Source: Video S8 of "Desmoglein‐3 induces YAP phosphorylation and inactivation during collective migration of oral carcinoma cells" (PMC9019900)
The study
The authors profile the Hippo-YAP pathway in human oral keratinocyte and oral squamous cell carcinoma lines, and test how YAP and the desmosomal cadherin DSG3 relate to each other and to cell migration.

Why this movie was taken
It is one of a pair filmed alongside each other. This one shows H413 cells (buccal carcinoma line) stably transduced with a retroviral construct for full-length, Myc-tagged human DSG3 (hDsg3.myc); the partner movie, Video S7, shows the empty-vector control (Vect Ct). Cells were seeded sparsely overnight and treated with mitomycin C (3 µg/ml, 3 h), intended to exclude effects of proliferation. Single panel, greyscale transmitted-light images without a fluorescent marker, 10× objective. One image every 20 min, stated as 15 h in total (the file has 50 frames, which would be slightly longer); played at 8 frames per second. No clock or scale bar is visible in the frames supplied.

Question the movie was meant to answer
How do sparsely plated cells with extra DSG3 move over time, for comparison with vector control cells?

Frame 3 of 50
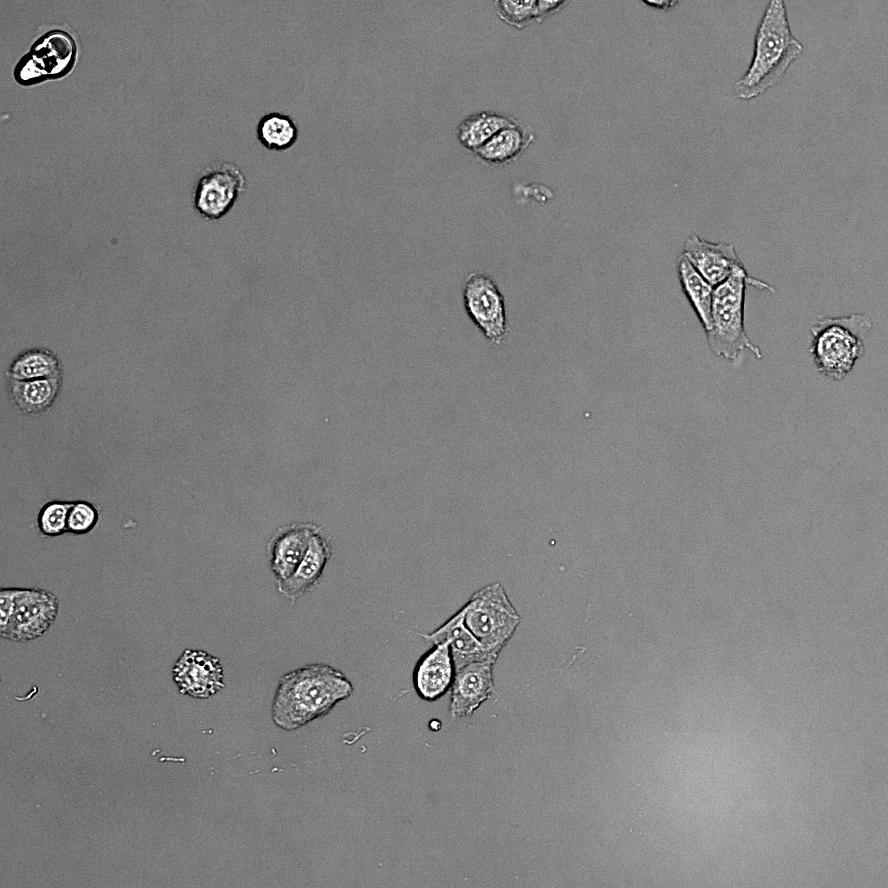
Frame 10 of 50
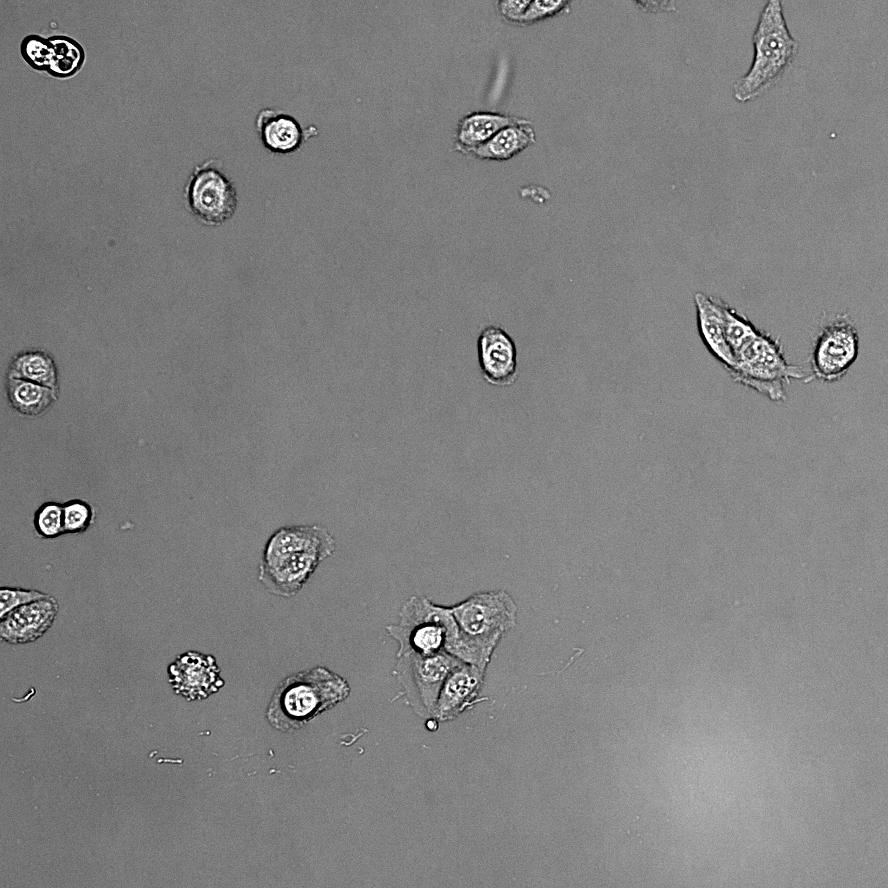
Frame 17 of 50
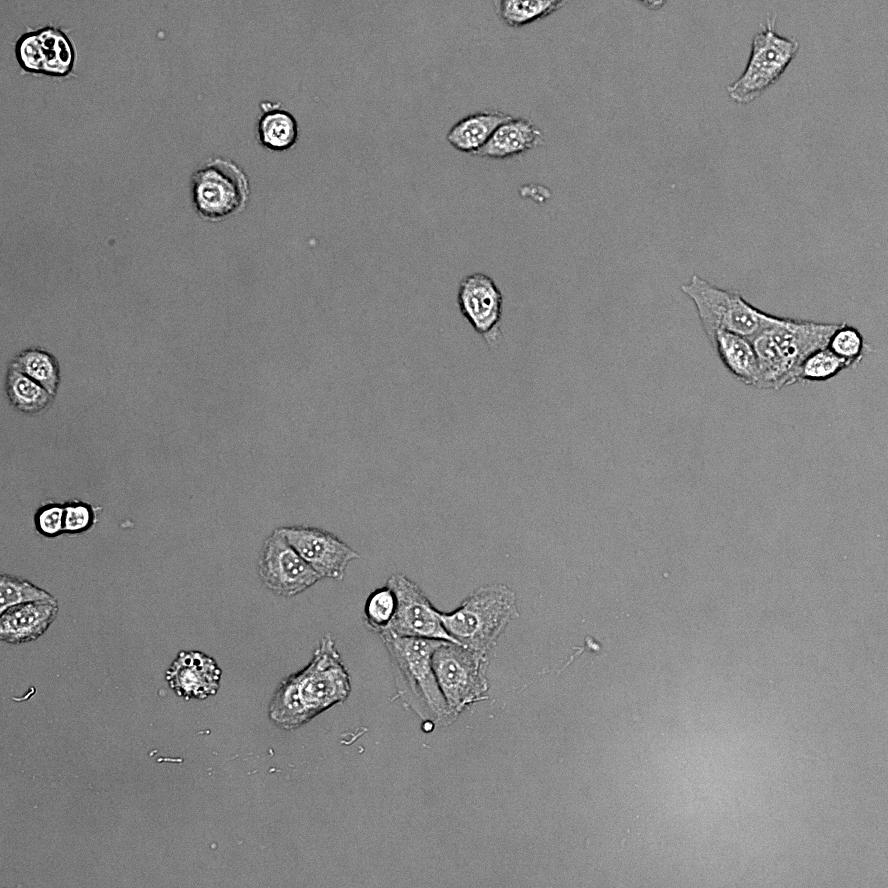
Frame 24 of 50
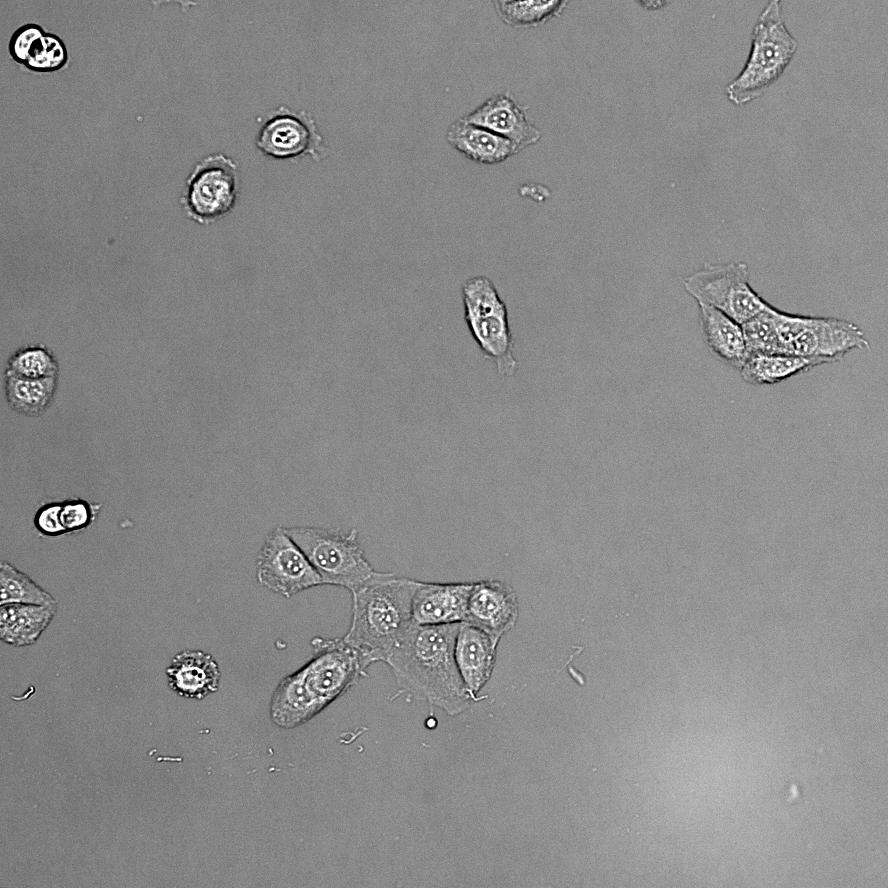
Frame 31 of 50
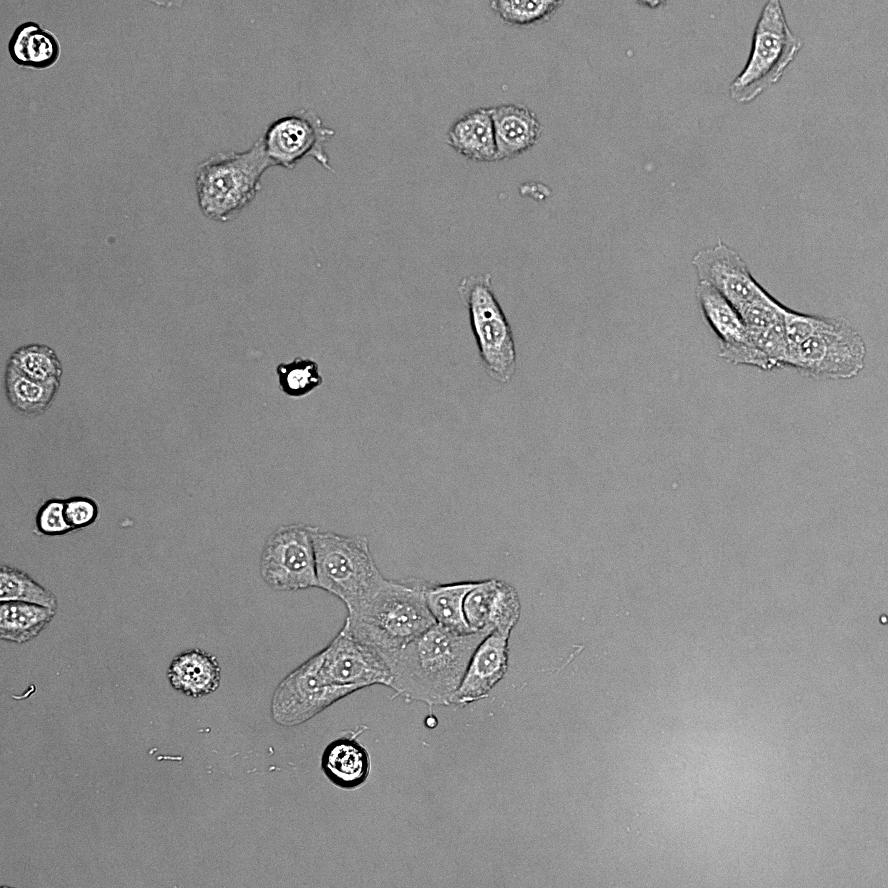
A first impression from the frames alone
A compact body rounds inside a still-spread cell outline, then flattens to leave two nuclei without visible cleavage. Seen: a spread outline appears to contain one nucleus. A bright round body then stands up inside it for more than 1.5 h, with nucleolus-like granules still visible, while the surrounding lamella stays spread. It flattens abruptly around frame 13, after which two nuclei lie side by side; a border between them shows later. Known: mitotic cells normally pull in their margins and lose nucleoli. Inference: this could be a cell lying on or inside another and then escaping, or an atypical mitosis whose cleavage was missed or failed. The first would be a reversible cell-in-cell state; the second would be an escape from mitomycin C that gives binucleate or late-separating cells.

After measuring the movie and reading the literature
Two nuclei briefly bunch up, then re-flatten
In one event, a thick, bright round body stands up for about two hours inside a flat cancer-cell outline and then settles into two nuclei with a border between them; two nucleus-like compartments are already seen as it rises, so it is most likely two overlapping, non-dividing cells rounding and re-spreading and not a hidden division.

What cannot be tested comes first: there is no membrane or DNA label and no z-stack, so two overlapping cells, one binucleate cell and one cell inside another cannot be cleanly separated. This is one event.

The event is real. A bright, dark-rimmed body rises in frame 7 inside a flat outline, is present in 6 of 6 frames to frame 12 (about 2 h), and flattens by frame 13. The outline scarcely retracts (4345-4466 px before, 4021-4189 px during) and rim darkness nearly doubles or more.

The premise of one nucleus is not confirmed. By eye, granules form two groups by frames 4-6, and two granule-bearing compartments with a pale septum are seen in frames 7-10, 4 of the 6 body frames. After flattening, two nuclei are there, and a border shows later. However, an automatic spot count does not tell single cells (3-10) from pairs (7-12) or the target (7-9), so two nuclei before frame 7 rests on visual reading. Area favours a pair but large single cells come close.

A hidden division is unlikely. All four real divisions examined, two here and two in vector control, pull in their margins, lose visible large nucleoli and cleave. The target does none of this. They also show that mitomycin C did not stop every cell dividing, but the target adds nothing to that.

I then tested whether a host nucleus stays outside the body, as one cell inside another would predict. No nucleolus-strength spot lies in the flat skirt in 4 of 4 frames 7-10, while flat neighbours score in 6 of 6 checks. Frames 11 and 12 each have one weaker spot, near a faint ring, so the option is weakened, not excluded.

I favour two overlapping interphase cells whose thick centres bunch up and re-spread (about 60%), then a binucleate cell (20%), transient cell-in-cell (14%) and failed mitosis (5%). A single cell nearby also stays a dome with a thin skirt for hours before flattening, and one control pair shows nested borders. The body's size, that of one rounded cell, counts against my reading. The cause of the rise is untested.

The source passages and figures opened, including Fig. S7 for this experiment, do not show the event. The nearest opened paper describes interphase rounding and respreading; entotic exit and reversible entrapment are also published. With 0 of 3 exact repeats, using a weak detector, nothing links it to DSG3.

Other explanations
1) One binucleate cell whose centre rises and which later shows or forms a border, about 20%. For: no border in frames 1-6, body size of one rounded cell, spot count not different from a single cell. Against: septum in frames 9-10, later crossing border, area nearer to pairs.
2) One cell inside the other and escaping (transient cell-in-cell), about 14%. For: body surrounded by spread cytoplasm; curved border afterwards; faint ring in frame 11 and one skirt spot in frames 11 and 12 could be a host nucleus. Against: 0 of 4 frames 7-10 show a strong nucleolus outside the body, against 6 of 6 control region-frames; no vacuole shown. On, in and beside cannot be told apart.
3) Mitosis with missed or failed cleavage, about 5%. Against: nucleoli persist through rounding, and two compartments are there at onset. Real divisions examined, 2 of 2 in this movie (round frames 3-4, cleaved by 5; round 11-14, cleaved by 15) and 2 of 2 in S7, draw in their margins, show no large nucleoli when round, and cleave. Weakness: a texture score did not separate target (26.7-36.9) from mitotic cells (19.1-33.1).
4) Imaging artefact, about 1%: neighbours and debris unchanged in the same frames.

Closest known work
Nearest: PMC10165398 (opened): interphase cells round by actomyosin contractility after partial loss of adhesion and can respread. Same kind of non-mitotic rounding; there induced by Accutase. What is left as new is only the setting: one spontaneous event with two nuclei in one body and a skirt left spread. 
PMC5624876 (opened): entosis in adherent A431/MCF7; inner cell exited in 4 of 13 tracked MCF7 cells; internalisation shown there by microscopy, not here. 
PMC8885815 (opened): transient reversible entrapment between two labelled cell types, often resolved within hours. 
PMC5505699 (opened): mitosis-driven entosis in adherent epithelia; no mitosis seen in the target. 
PMC9280122 (opened): review of cell-in-cell events in oral carcinoma, including escape. 
PMC4022105 (search a check only, not opened): DSG3, Rac1/Cdc42 and actin.

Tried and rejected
Ring detector across movies: found the target in 2 of 6 frames and is swamped by dead, vacuolated and dividing cells; used only to choose what to view. Texture score overlaps with mitotic cells and the disc can reach the rim; does not discriminate. Spot counting does not separate singles from pairs, so my earlier use of 'four or more nucleoli' as proof of two nuclei is dropped. Area overlaps with large single cells when all frames are used. Automatic picking inside the bright body catches rim highlights; compartments are judged by eye. Outline segmentation fails after frame 20 when cells merge. First crop was cut too low and redone.

